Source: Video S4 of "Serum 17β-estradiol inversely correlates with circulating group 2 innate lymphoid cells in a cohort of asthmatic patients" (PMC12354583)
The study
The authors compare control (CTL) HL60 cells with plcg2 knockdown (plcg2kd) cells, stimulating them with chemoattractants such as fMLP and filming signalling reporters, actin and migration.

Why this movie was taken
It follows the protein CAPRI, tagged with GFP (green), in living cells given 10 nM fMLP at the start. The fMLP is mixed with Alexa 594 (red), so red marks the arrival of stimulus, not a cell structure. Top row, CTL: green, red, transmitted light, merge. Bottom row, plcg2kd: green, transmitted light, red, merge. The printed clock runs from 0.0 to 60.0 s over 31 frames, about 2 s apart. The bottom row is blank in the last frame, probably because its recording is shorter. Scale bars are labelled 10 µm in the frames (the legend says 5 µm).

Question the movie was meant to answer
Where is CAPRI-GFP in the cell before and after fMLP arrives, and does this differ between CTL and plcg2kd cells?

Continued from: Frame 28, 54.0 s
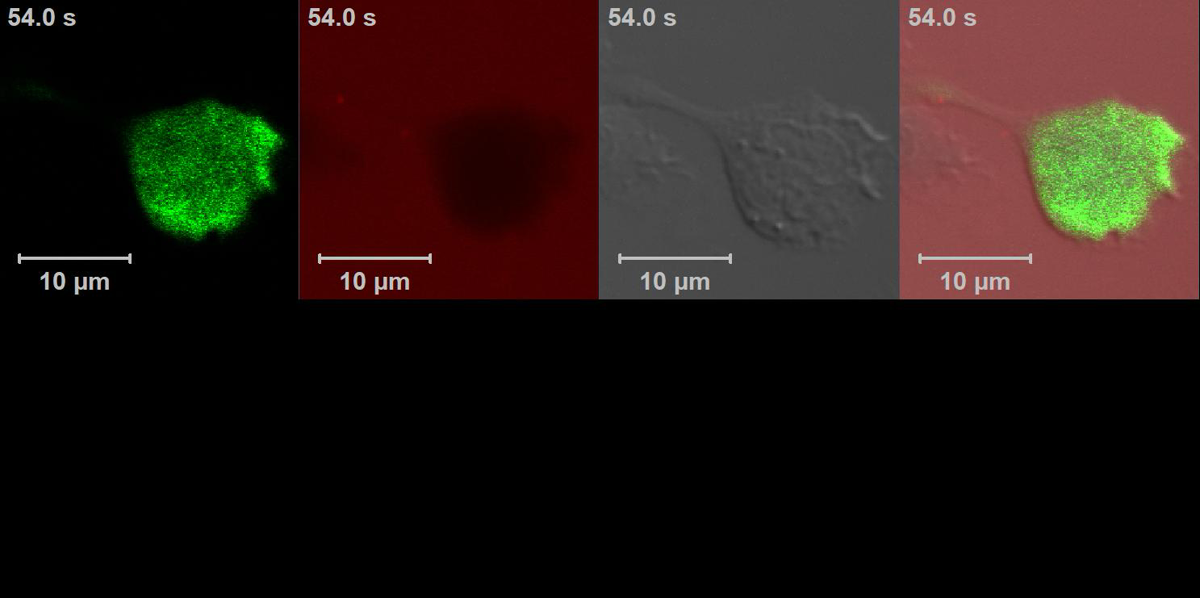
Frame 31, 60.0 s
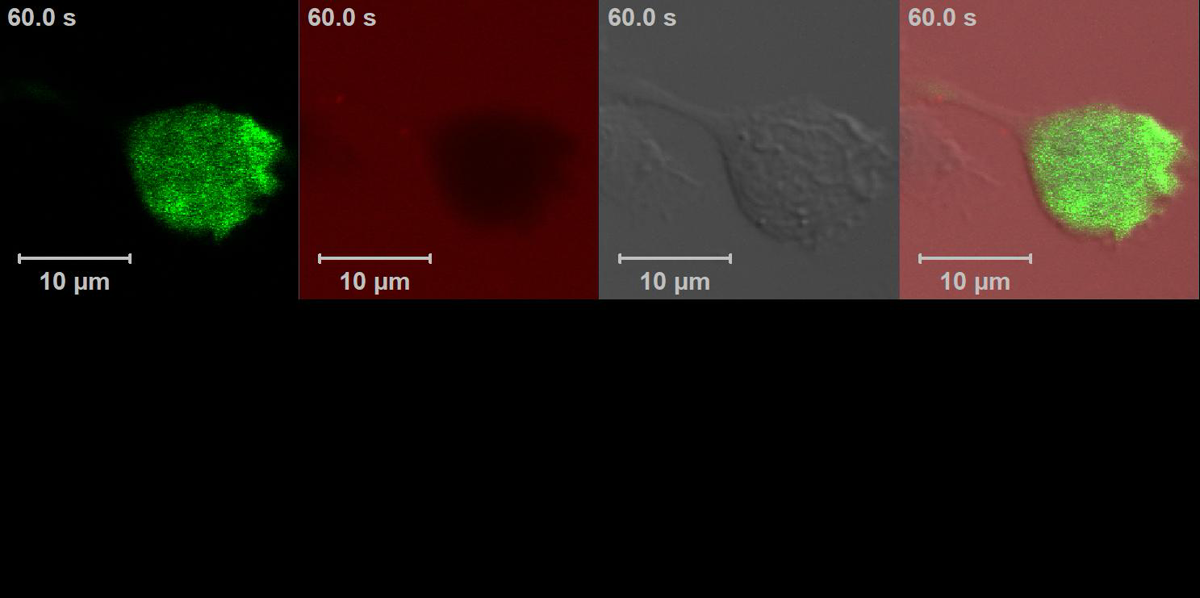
The CTL cell is gathering CAPRI into the ruffles opposite its tail while the lower margin loses it, so the probable front is becoming more distinct. Over 6 s, the bright zone beside those ruffles grows by roughly a third to about 2 µm deep, and the lower patch breaks up to about a quarter of its area, leaving a small spike. Transmitted light shows folds across the same region, so actin-driven ruffling has probably piled up cytoplasm and membrane there. Local CAPRI binding at an active front is also possible, since CAPRI localises with F-actin at the leading edge of chemotaxing cells (PMC9630474), but a membrane or volume marker would be needed to tell. The front edge gains only about 0.3 µm, so the ruffles are probably folding back more than carrying the cell forward, and the tail still anchors or trails behind.

About 56 s after dye arrival, with Alexa 594 holding at about half its peak, no continuous rim has returned. The early recruitment was therefore transient within this movie, and later enrichment is local. The knockdown cell has no data here, so whether it would also develop such a late front remains unknown.

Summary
From other work, fMLP activates Gi-coupled receptors, Ras and phospholipase C. The resulting calcium rise brings CAPRI to the membrane, where it switches Ras off; its C2 domain is required, and its PH domain contributes through PIP3 (PMC9630474). In the CTL cell, CAPRI began throughout the body and tail. Dye arrived near 4 s; CAPRI brightened along the broad margin from about 6 s, and at 8–14 s the outermost micrometre was nearly twice as bright as the deep cytoplasm. Edge signal then fell mostly between 12 and 20 s, leaving patches set back from the edge that evened out by 28 s. The margin drew back about 1.6 µm from 4 to 28 s and later advanced again. Later enrichment was local, in a lower corner around 32–48 s and in ruffles opposite the tail by 60 s.

The plcg2kd cell met dye near 2 s, filled in between its lobes by 12 s and lost about 15% of its footprint from 36 to 52 s. CAPRI stayed in a broad zone around dim central areas, probably the lobed nucleus, with only a shallow lower-margin enrichment at about 12–24 s. Alexa 594 in the CTL movie halves between about 20 and 50 s, by bleaching or dilution, but the edge loss began while it was near its peak, so falling stimulus did not start CAPRI's release.

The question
The movie answers partly. Before fMLP, CAPRI looks mainly cytosolic in both cells (0.0 s). Afterwards, the CTL cell concentrates it at the broad margin (clearest at 8–14 s; see 12.0 s), then loses most of that edge contrast (20.0 and 28.0 s). The plcg2kd cell's enrichment is much weaker and slower: at best about 25% above the cytoplasm 2–3 µm inside (12.0 and 20.0 s), fading by 32 s, and explicable by shape change. The difference supports PLCγ2-dependent recruitment, probably through calcium. In the study's separate 10 nM calcium movie, Fluo-4 in most CTL cells peaks within about 4 s of dye and then declines, similar to the timing of CAPRI here; knockdown cells also respond, so weak rather than absent recruitment would be reasonable. However, calcium and membrane are unlabelled here, the cells differ greatly in shape, only one represents each condition, and the knockdown's dye signal is flat, probably clipped, so equal doses cannot be shown.

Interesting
1. CAPRI recruitment in the CTL cell was strongest opposite the tail although dye surrounded the cell. Existing polarity may bias calcium, PIP3, F-actin or membrane folding; CAPRI is known to sit with F-actin at leading edges (PMC9630474). The asymmetry is clear, its cause uncertain, and this margin had begun to brighten slightly before dye arrived. Co-imaging calcium, a membrane marker and CAPRI C2 and PH mutants would test it.

2. The tail lost nearly all its CAPRI signal by 52 s while still visible in transmitted light. Its dye shadow faded as well, so it probably thinned or left the focal plane rather than selectively losing CAPRI; bleaching could add. Z-stacks with an inert cytosolic fluorophore and photoactivatable CAPRI would distinguish these.

3. The knockdown cell filled the gap between its lobes within about 10 s of dye arrival without a sharp CAPRI rim. Its lobe tips drew in or thinned and a round knob flattened over the next 20 s, so reshaping as well as spreading is involved. Weak Ras inhibition might favour such spreading, but that is speculative. Imaging Ras and actin with buffer-only additions and PLCγ2 rescue would test it.

